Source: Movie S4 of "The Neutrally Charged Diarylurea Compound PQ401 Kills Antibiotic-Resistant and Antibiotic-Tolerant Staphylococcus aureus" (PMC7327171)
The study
The authors test a small diarylurea compound, PQ401, on bacteria, on red blood cells and on artificial membranes, and ask how it acts on lipid bilayers of different composition.

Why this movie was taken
It is one of a set in which giant unilamellar vesicles (GUVs, artificial spheres bounded by a single lipid bilayer, containing no cells) are watched after a compound is added. These GUVs are POPC/cholesterol (7:3), used to mimic mammalian membranes. The bilayer carries 0.05% of a rhodamine-labelled lipid (18:1 Liss Rhod PE), so grey-level brightness shows where labelled lipid is. Vesicles were made in sucrose, diluted in a glucose-containing solution and left to settle on the well bottom. PQ401 was added to 10 µg/ml at t = 0 s. Single panel, fluorescence microscope, 63× objective; printed clock runs from 0 to 300 s; scale bar 10 µm. The dose and lipid mix come from the caption; no label in the frames confirms them.

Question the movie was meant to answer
Does the vesicle's shape, surface or integrity change after PQ401 is added, or does it stay the same, over these 5 min?

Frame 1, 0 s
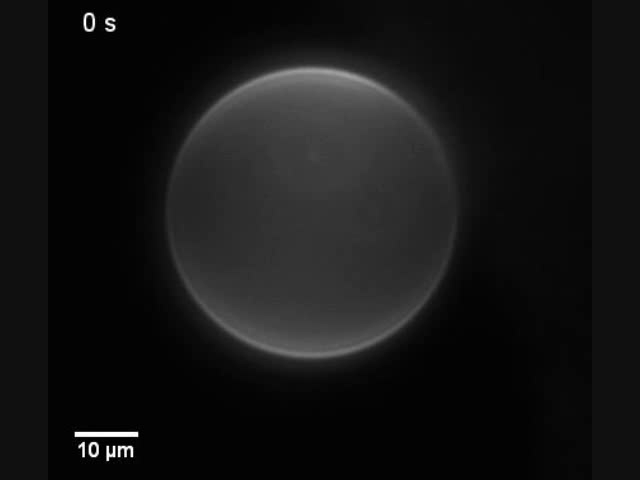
The vesicle is a closed POPC/cholesterol bilayer around a sucrose solution, with no proteins, cytoskeleton or metabolism, so any response to PQ401 must come from the lipids and the water and solutes around them. Its heavier sucrose filling lets it sink and rest on the well bottom. In other work, cholesterol packs lipid chains more tightly, leaving the bilayer fluid but thicker, stiffer and harder for small molecules to enter (PMC12195132). The experiment asks whether PQ401 can still get in. Insertion into the outer leaflet would add area there and could drive undulations, buds, tubes or lipid clumps; severe disruption would open pores or burst the sphere.

At time zero the bilayer is intact and probably slightly tense: it forms a smooth sphere about 46 µm across, with a continuous rim and no visible undulations or buds. The rhodamine lipid shows no sharp-edged patches, fitting a single mixed fluid phase; the rim's brighter opposite poles probably reflect dye orientation relative to polarised light rather than lipid domains. The dim interior is mostly out-of-focus membrane above and below, so it does not report the contents. Two faint features may be small lipid deposits, useful to follow: a spot with a broad halo, and a weaker one about 12 µm away toward one flank. They are present from the start, so PQ401 probably did not make them.

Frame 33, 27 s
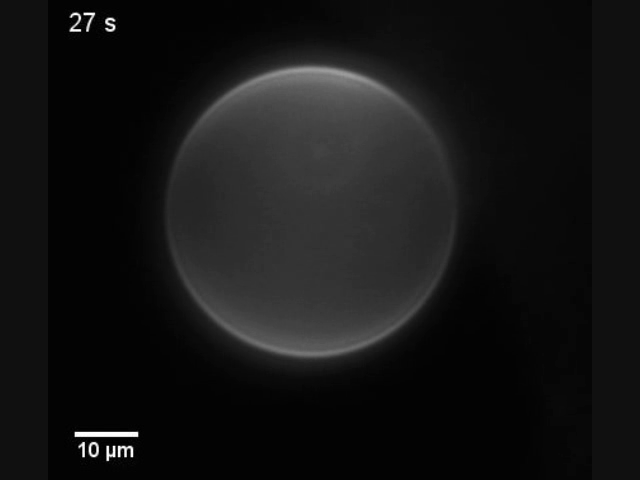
The bilayer has not visibly responded in the first 27 s: the vesicle remains a smooth sphere about 46 µm across, with an unbroken rim and no undulation, bud or tube. Its constant outline argues against large gains in membrane area, marked swelling or shrinkage, or loss of lipid. The rhodamine lipid also stays evenly mixed, with the same two brighter poles and no growing clumps. The faint spot noted earlier wavers in contrast and shifts slightly but does not grow, so it is probably a small deposit moving in the fluid membrane or through focus, not a response.

This does not yet show that PQ401 is excluded. The compound may still be mixing through the well, since diffusion alone over millimetres takes many minutes, or a little may have inserted without deforming the bilayer. Small pores could also go unseen, because the dye marks lipid and not the sucrose inside.

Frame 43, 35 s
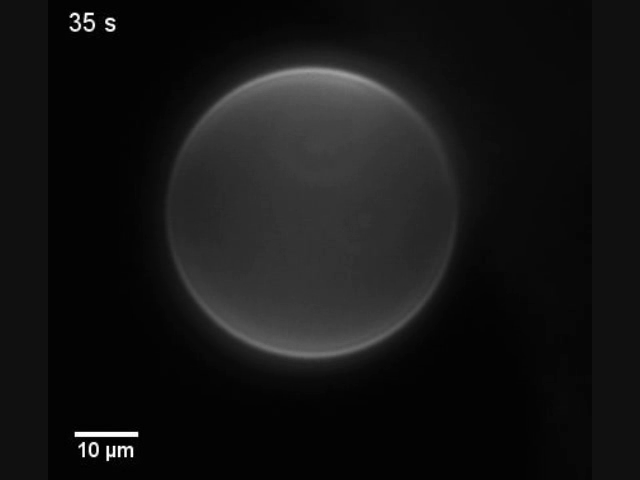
The bilayer still shows no visible response to PQ401 between 27 and 35 s: it remains a smooth, closed sphere of about the same diameter, with no undulation, bud or break. Because a sphere encloses its volume with the least possible membrane, substantial area added by inserted compound should leave slack and let the outline flicker or deform, unless water entry took up that slack by swelling the vesicle. Neither is visible, so any insertion so far is probably slight, or relaxes without changing shape. The rhodamine lipid also keeps its even spread.

The brighter deposit's central spot softens, while the ring around it, about 5.5 µm in radius and present since the first seconds, keeps its size and contrast. The weaker deposit on the flank also shows as a small ring. Such rings are what small bright objects make well above or below the focal plane, so both deposits probably lie on or near the upper or lower membrane, and neither gives a sign of lipid clumping. Limited delivery of PQ401 and resistance of the cholesterol-rich bilayer both remain possible explanations.

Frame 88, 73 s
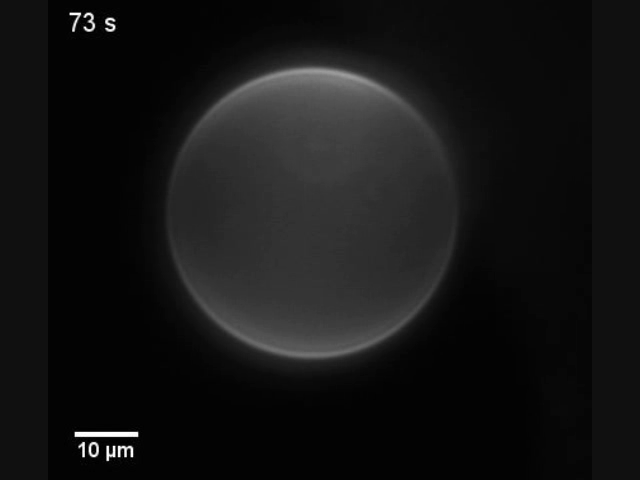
The bilayer holds its state through 73 s, with no sign of a delayed response to PQ401. The vesicle stays a smooth, closed sphere, its diameter unchanged to within about 0.3%, so its visible membrane area has changed by well under 1%. There is no stepwise shrinkage of the kind seen in other GUVs when an osmotically tense membrane tears, vents fluid and reseals (PMC4197780). The rhodamine lipid remains evenly mixed. The brighter deposit keeps its out-of-focus ring throughout, at steady size and contrast, while its centre wanders by one or two micrometres. That fits a small body jostled thermally on or near a fluid membrane, not lipid collecting into a clump.

A tense bilayer could hide a little insertion: added molecules would first relieve its stretch, and only further area would appear as undulations or buds. The longer quiet period makes slow mixing a somewhat weaker explanation and resistance of the cholesterol-stiffened membrane a stronger one, but this vesicle alone cannot show that PQ401 has reached it.

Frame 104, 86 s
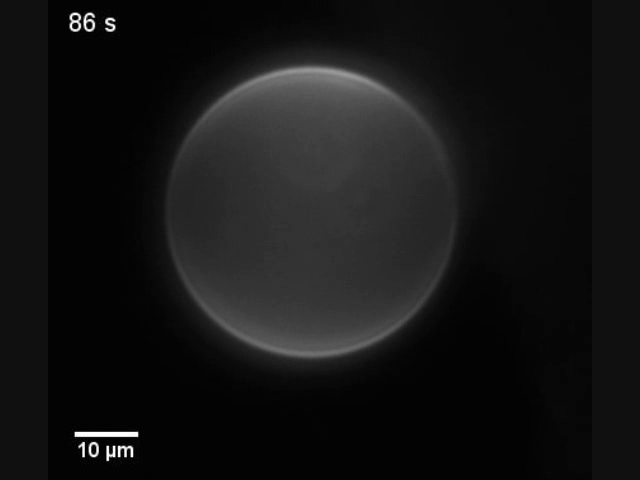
The bilayer still shows no visible response to PQ401 between 73 and 86 s. The vesicle remains a smooth, closed sphere with its diameter steady to within about 1%, and its outline shows no brief dent, flicker or bud during the interval. The membrane therefore has no visible slack, and there is no sign of lipid being shed.

The rhodamine lipid stays about as bright and as evenly spread around the rim, which argues against detergent-like removal of much lipid into the surrounding solution. The broad, faint haze persists and may sit slightly closer to the vesicle's centre, but it neither sharpens nor brightens. It still fits an out-of-focus deposit drifting on or near a fluid membrane better than growing lipid clumps.

This short interval adds only modestly to the case that the cholesterol-rich bilayer resists deformation. Slight insertion or leakage too small to alter its shape remains possible.

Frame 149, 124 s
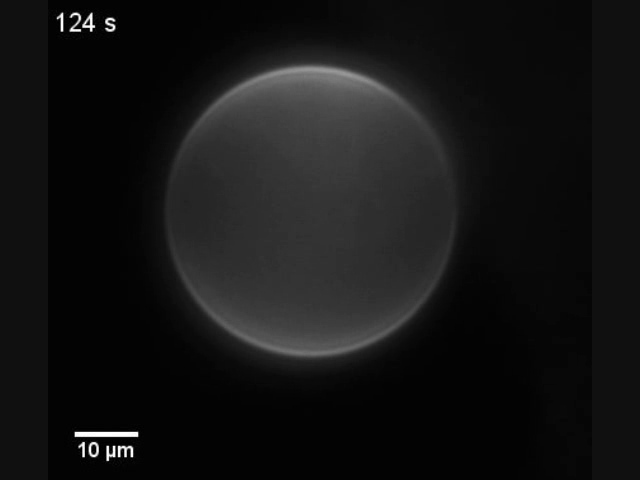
The bilayer remains visibly unchanged past two minutes: the vesicle stays a smooth, closed sphere of the same diameter to within about 1%, with no bud, tube or break at any point from 86 to 124 s. The rhodamine lipid keeps its even spread and rim brightness, so there is no sign of lipid clumping or loss.

The two deposits are what move. The brighter one loses about a third to a half of its ring contrast but stays detectable, drifting a micrometre or two toward the vesicle's centre by about 105 s and then sideways and back. The weaker one keeps a place a few micrometres nearer the centre than it held earlier. Their paths differ, so they are not simply carried by the vesicle turning as a rigid ball or by a shift of focus; each probably wanders on its own in or beside the fluid membrane. The fading is the reverse of a growing lipid aggregate.

Modest insertion of PQ401 could still be masked. In other bilayers, cholesterol flips quickly between leaflets, so it could relieve crowding in the outer leaflet and suppress bending. It would not remove the added total area, however, so the steady outline still argues against extensive insertion.

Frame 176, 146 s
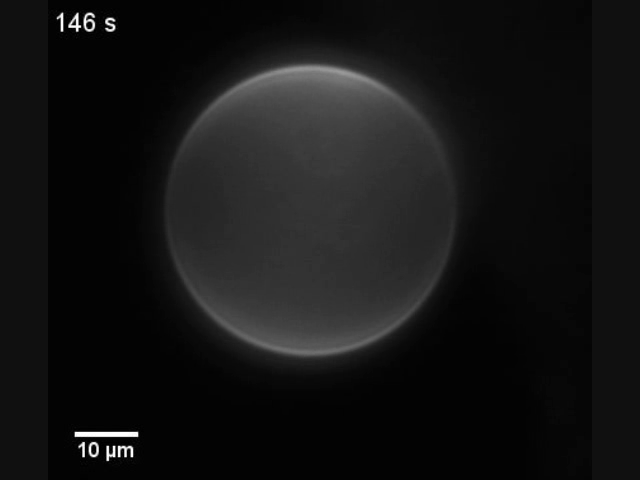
The bilayer still shows no visible response to PQ401 as the recording nears its midpoint. From 124 to 146 s the vesicle stays a smooth, closed sphere with its diameter steady to within about 1%, and no undulation, bud, tube or tear appears even briefly. The rhodamine lipid stays spread along the whole rim. The brighter deposit, hard to see at 124 s, regains a faint spot inside a smaller ring, about 4.3 µm in radius, by about 145 s. A tighter ring at low contrast suggests that the deposit has moved closer to focus, not gathered lipid.

The two brighter poles also persist with the same orientation, and their brightness relative to the dim flanks has changed by only about 2% since the start. If they do reflect dye alignment in the membrane, as suggested earlier, then the bilayer has probably kept its gross molecular order, although this is too coarse a measure to detect mild disordering by a few inserted molecules. The continued quiet fits a cholesterol-rich membrane that takes up little PQ401 or tolerates it, but the frames cannot separate these or confirm local delivery.

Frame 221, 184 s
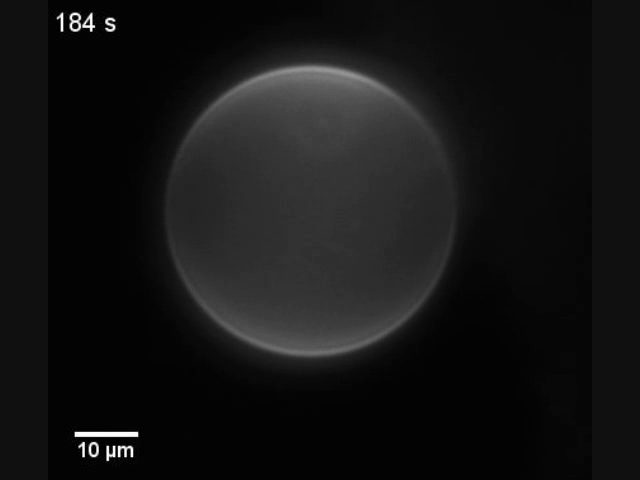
The bilayer still shows no visible response to PQ401 three minutes after the stated addition. From 146 to 184 s the vesicle stays a smooth, closed sphere of unchanged diameter to within about 1%, with no undulation, bud or tear, and the rhodamine lipid remains continuous around the rim.

The steady size also bears on leakage. If lasting small pores let glucose in faster than the larger sucrose could leave, water would follow, stretching this apparently taut membrane until it swelled, tore or vented. None of that is seen, although slow leaks, brief pores or balanced exchange could still escape notice.

The main change is that the brighter deposit travels about 3–4 µm toward one bright pole, regaining contrast as it goes, with a ring now about 4 µm in radius, against 5.5 µm at the start. A body sliding along a spherical membrane toward the rim also approaches the focal plane, so its ring should shrink in this way. That favours a deposit on the bilayer over one floating free, without proving it. The rim near it stays undistorted, and nothing suggests progressive lipid clumping.

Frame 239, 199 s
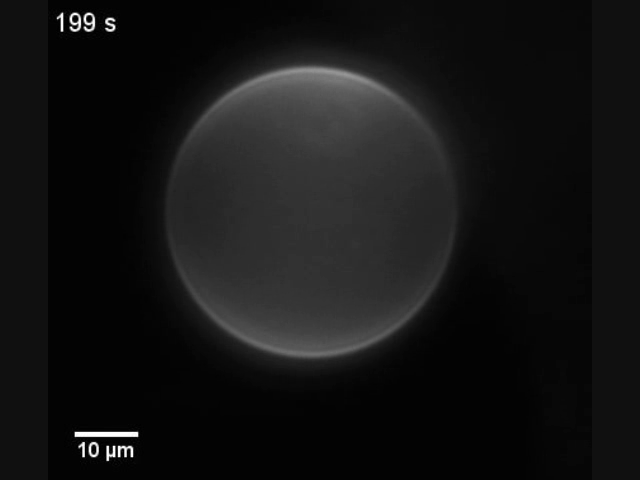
The bilayer still shows no visible response to PQ401 between 184 and 199 s. The vesicle remains a smooth, closed sphere of unchanged diameter to within about 1%, with no undulation, bud or tear, and the rhodamine lipid stays continuous around the rim.

The weak, ring-like haze persists near the same bright pole, wavering in contrast but neither growing nor clearly travelling. Its blurred form still fits a small deposit out of focus, above or below the midplane. Whether it sits on the membrane, inside the vesicle or just outside cannot be told, so it should not be read as lipid gathering within the bilayer. The rim beside it keeps its curvature, with no sign of local bending.

This short interval adds a little to the case that the cholesterol-rich membrane resists deformation, without showing how much PQ401, if any, has entered it.

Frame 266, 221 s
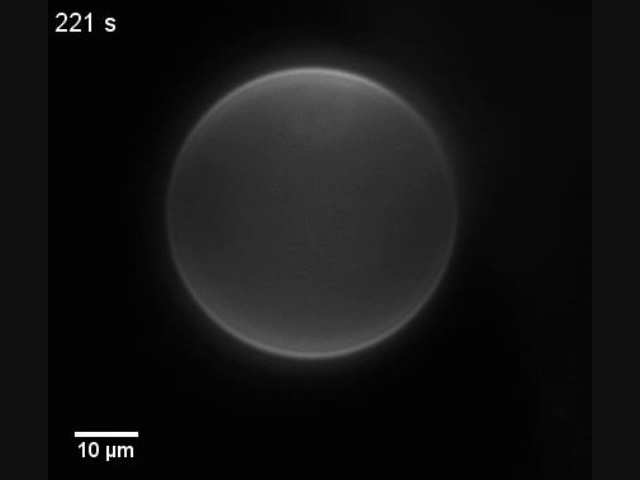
The bilayer still shows no visible response to PQ401 between 199 and 221 s. The vesicle stays a smooth, closed sphere of unchanged diameter to within about 1%, with no undulation, bud or tear, and the rhodamine lipid remains continuous around the rim with the same two brighter poles.

The ring-like haze near one pole wavers and perhaps wanders a micrometre or two, without growing or gaining contrast. In other fluid bilayers, a single lipid would typically diffuse several micrometres or more in this time. Such limited net movement could fit a larger, slower deposit, but one short track cannot establish this or show that it is attached to the membrane.

Nearly four minutes of stability increasingly disfavours slow, cumulative damage that would add area or shed lipid. It fits a cholesterol-rich membrane that takes up little PQ401 or tolerates it, though small or brief leaks would remain unseen.

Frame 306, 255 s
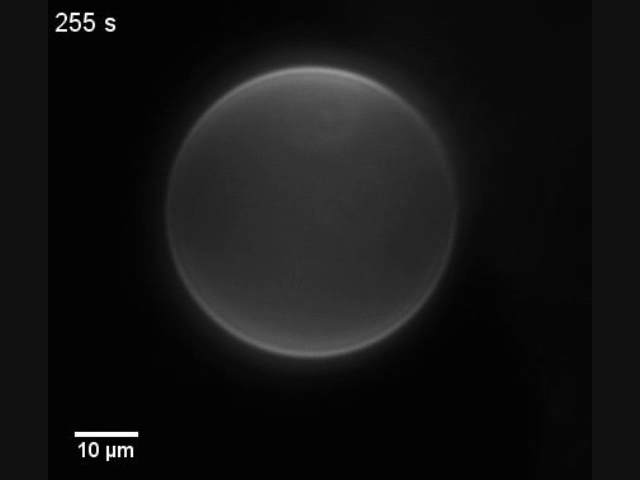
The bilayer still shows no visible response to PQ401 between 221 and 255 s. The vesicle remains a smooth, closed sphere of unchanged diameter to within about 1%, with no undulation, bud or tear, and the rhodamine lipid stays continuous around the rim without clear loss or clumping.

The brighter deposit changes contrast but shifts only about a micrometre, after travelling several micrometres toward this pole between about 145 and 205 s. A mix of quiet spells and longer runs is what random thermal motion of one body can look like, so neither attachment nor steady transport needs to be assumed. The weaker deposit also persists nearer the vesicle's centre.

The longer quiet period adds to the evidence against delayed, extensive insertion, though not against slight uptake or small leaks. A companion movie shows what a PQ401 response can look like: a DOPC/DOPG vesicle given less compound, 4 µg/ml, gathers bright lipid spots from about 40 s and collapses at about 99 s. That membrane differs in its charged DOPG and its phospholipid chains as well as in lacking cholesterol, so the contrast shows that composition probably matters without singling out cholesterol.

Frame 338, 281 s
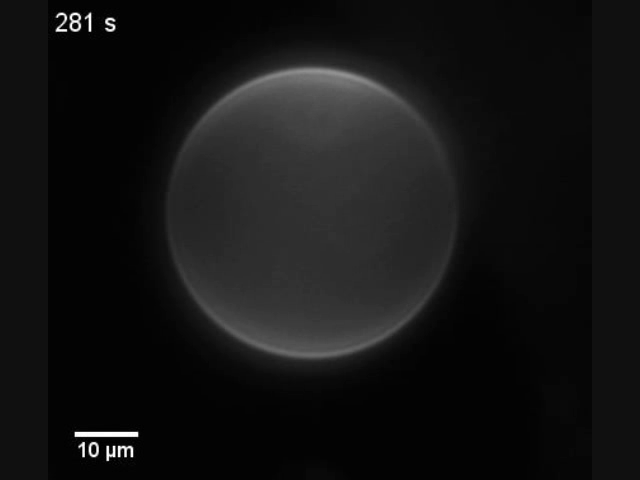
The bilayer still shows no visible response to PQ401 between 255 and 281 s, close to the end of the five-minute watch. The vesicle remains a smooth, closed sphere of unchanged diameter to within about 1%, with no undulation, bud or tear, and the rhodamine lipid stays continuous around the rim.

The brighter deposit keeps its ring until about 275 s while sliding about 2 µm sideways beneath the bright pole, then briefly weakens to a faint glow near 280 s. Moving alongside the rim without dimming it or bending it fits a small body wandering on or near the fluid membrane. The dip in contrast fits a small change in depth or orientation of the deposit, and does not fit lipid steadily gathering into a clump.

The membrane has therefore kept its shape and integrity at this resolution. This supports a cholesterol-rich bilayer that takes up little PQ401 or tolerates it, with slight insertion, small leaks and incomplete delivery still not excluded.

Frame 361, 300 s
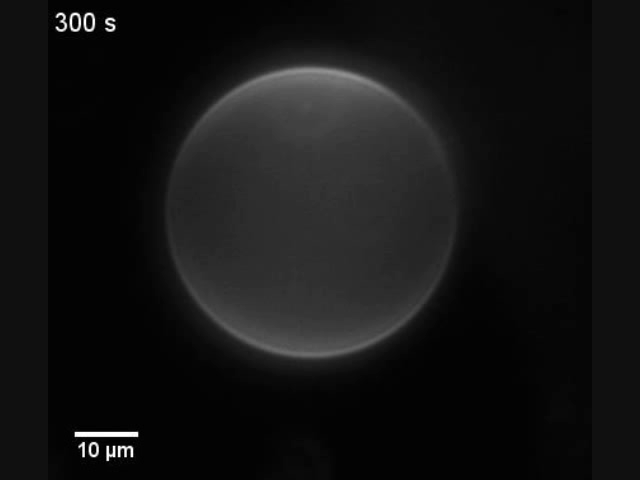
The bilayer ends the five-minute watch without a visible response to PQ401: from 281 to 300 s the vesicle stays a smooth, closed sphere about 46 µm across, with no undulation, bud or tear, and the rhodamine lipid remains continuous around the rim. The rim has dimmed by about 8% since the start, gradually and without a step. Vesicles in the companion movies with DMSO alone and with less PQ401 dim by about 5–6%, so bleaching is the likely main cause, not lipid loss. For this vesicle, shape, surface and integrity therefore stayed the same at this resolution.

The brighter deposit slides another micrometre or two sideways by about 285 s and then rests near the pole as a spot in a ring about 4 µm in radius. It still shows no lipid accumulation. From about 283 s a separate faint, ringed object drifts into view in the surrounding fluid beyond the opposite pole. It is probably a small vesicle or lipid scrap; a clear gap separates it from the rim, so it is not a bud shed by this membrane.

The likeliest reading is that cholesterol's tight packing with POPC keeps PQ401 uptake too low to add appreciable area, or lets the membrane absorb a little without deforming. Slight insertion, small sucrose leaks and incomplete delivery remain untested here.

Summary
The vesicle is a closed POPC/cholesterol bilayer around sucrose, so its response to PQ401 depends only on lipids, water and solutes. Compound entering the membrane should add area and produce slack, undulations, buds or tubes; severe damage should tear or collapse it. None of this appears. At 0 s the bilayer forms a smooth sphere about 46 µm across, and at 73, 146, 221 and 300 s it remains closed with its diameter unchanged to within about 0.3%. The rhodamine lipid stays continuous around the rim, with the same two brighter poles and no clear clumping or shedding. The rim dims gradually by about 8%, against 5–6% in companion movies with DMSO or less PQ401, so bleaching probably explains most of it.

The only changes inside the outline are two faint, out-of-focus deposits, both present from the first seconds. The brighter one wanders for two minutes, loses contrast around 125 s without disappearing, travels several micrometres toward one pole between about 145 and 205 s, then moves sideways near it. Its ring tightens from about 5.5 to 4 µm in radius. The weaker one wanders separately nearer the vesicle's centre. Neither shows sustained growth. The likeliest reading is that the cholesterol-rich bilayer takes up little PQ401 or tolerates what enters. In other work, cholesterol tightens lipid packing, stiffens the membrane and lowers uptake of at least one drug, amantadine (PMC12195132).

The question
The vesicle's shape, visible surface and gross integrity stay the same for 5 min after the stated addition. For shape, the movie answers clearly: the 0, 73, 146, 221 and 300 s frames show the same smooth, unbroken sphere, and the frames between show no brief bud, tube or tear. For integrity, the answer is partial, because labelled lipid cannot report small pores or balanced sucrose and glucose leakage. The movie also cannot show why nothing happened, or that PQ401 arrived. The companion movies help: a DOPC/DOPG vesicle given only 4 µg/ml gathers bright spots from about 40 s and collapses at about 99 s, while POPC/cholesterol vesicles given 4 µg/ml or DMSO stay intact for 300 s like this one. Each shows one vesicle, and the two lipid mixes differ in charge and chains as well as cholesterol, so the role of cholesterol itself stays untested.

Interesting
1. The brighter deposit ends about 7 µm nearer one pole than it began (0 versus 300 s), and its blur ring shrinks roughly as expected if it slid along the sphere toward the focal plane. I am fairly sure of the displacement and moderately confident that it sits on the bilayer. The two deposits take different paths, which argues against rigid rotation of the vesicle. Confocal stacks and tracking in untreated vesicles would test this.

2. The vesicle strays by no more than about 0.5 µm and returns close to its starting position, less than I would expect for a freely diffusing sphere. The POPC/cholesterol vesicles in the DMSO and 4 µg/ml movies drift 11–13 µm over the same time. It may be weakly stuck to the well, which could add tension and hide modest area gain. My confidence is low, because the movie may have been stabilised. Contact imaging, raw footage and micropipette aspiration would test it.

3. The bright poles keep their orientation, and their brightness relative to the flanks holds to within about 2%, so dye alignment probably persists. POPC/cholesterol vesicles in the DMSO and 4 µg/ml movies have bright poles along the same direction, so PQ401 does not cause the pattern and the optics probably do. Rotating the excitation polarisation should rotate the poles, and Laurdan imaging could detect subtler PQ401-induced disorder.

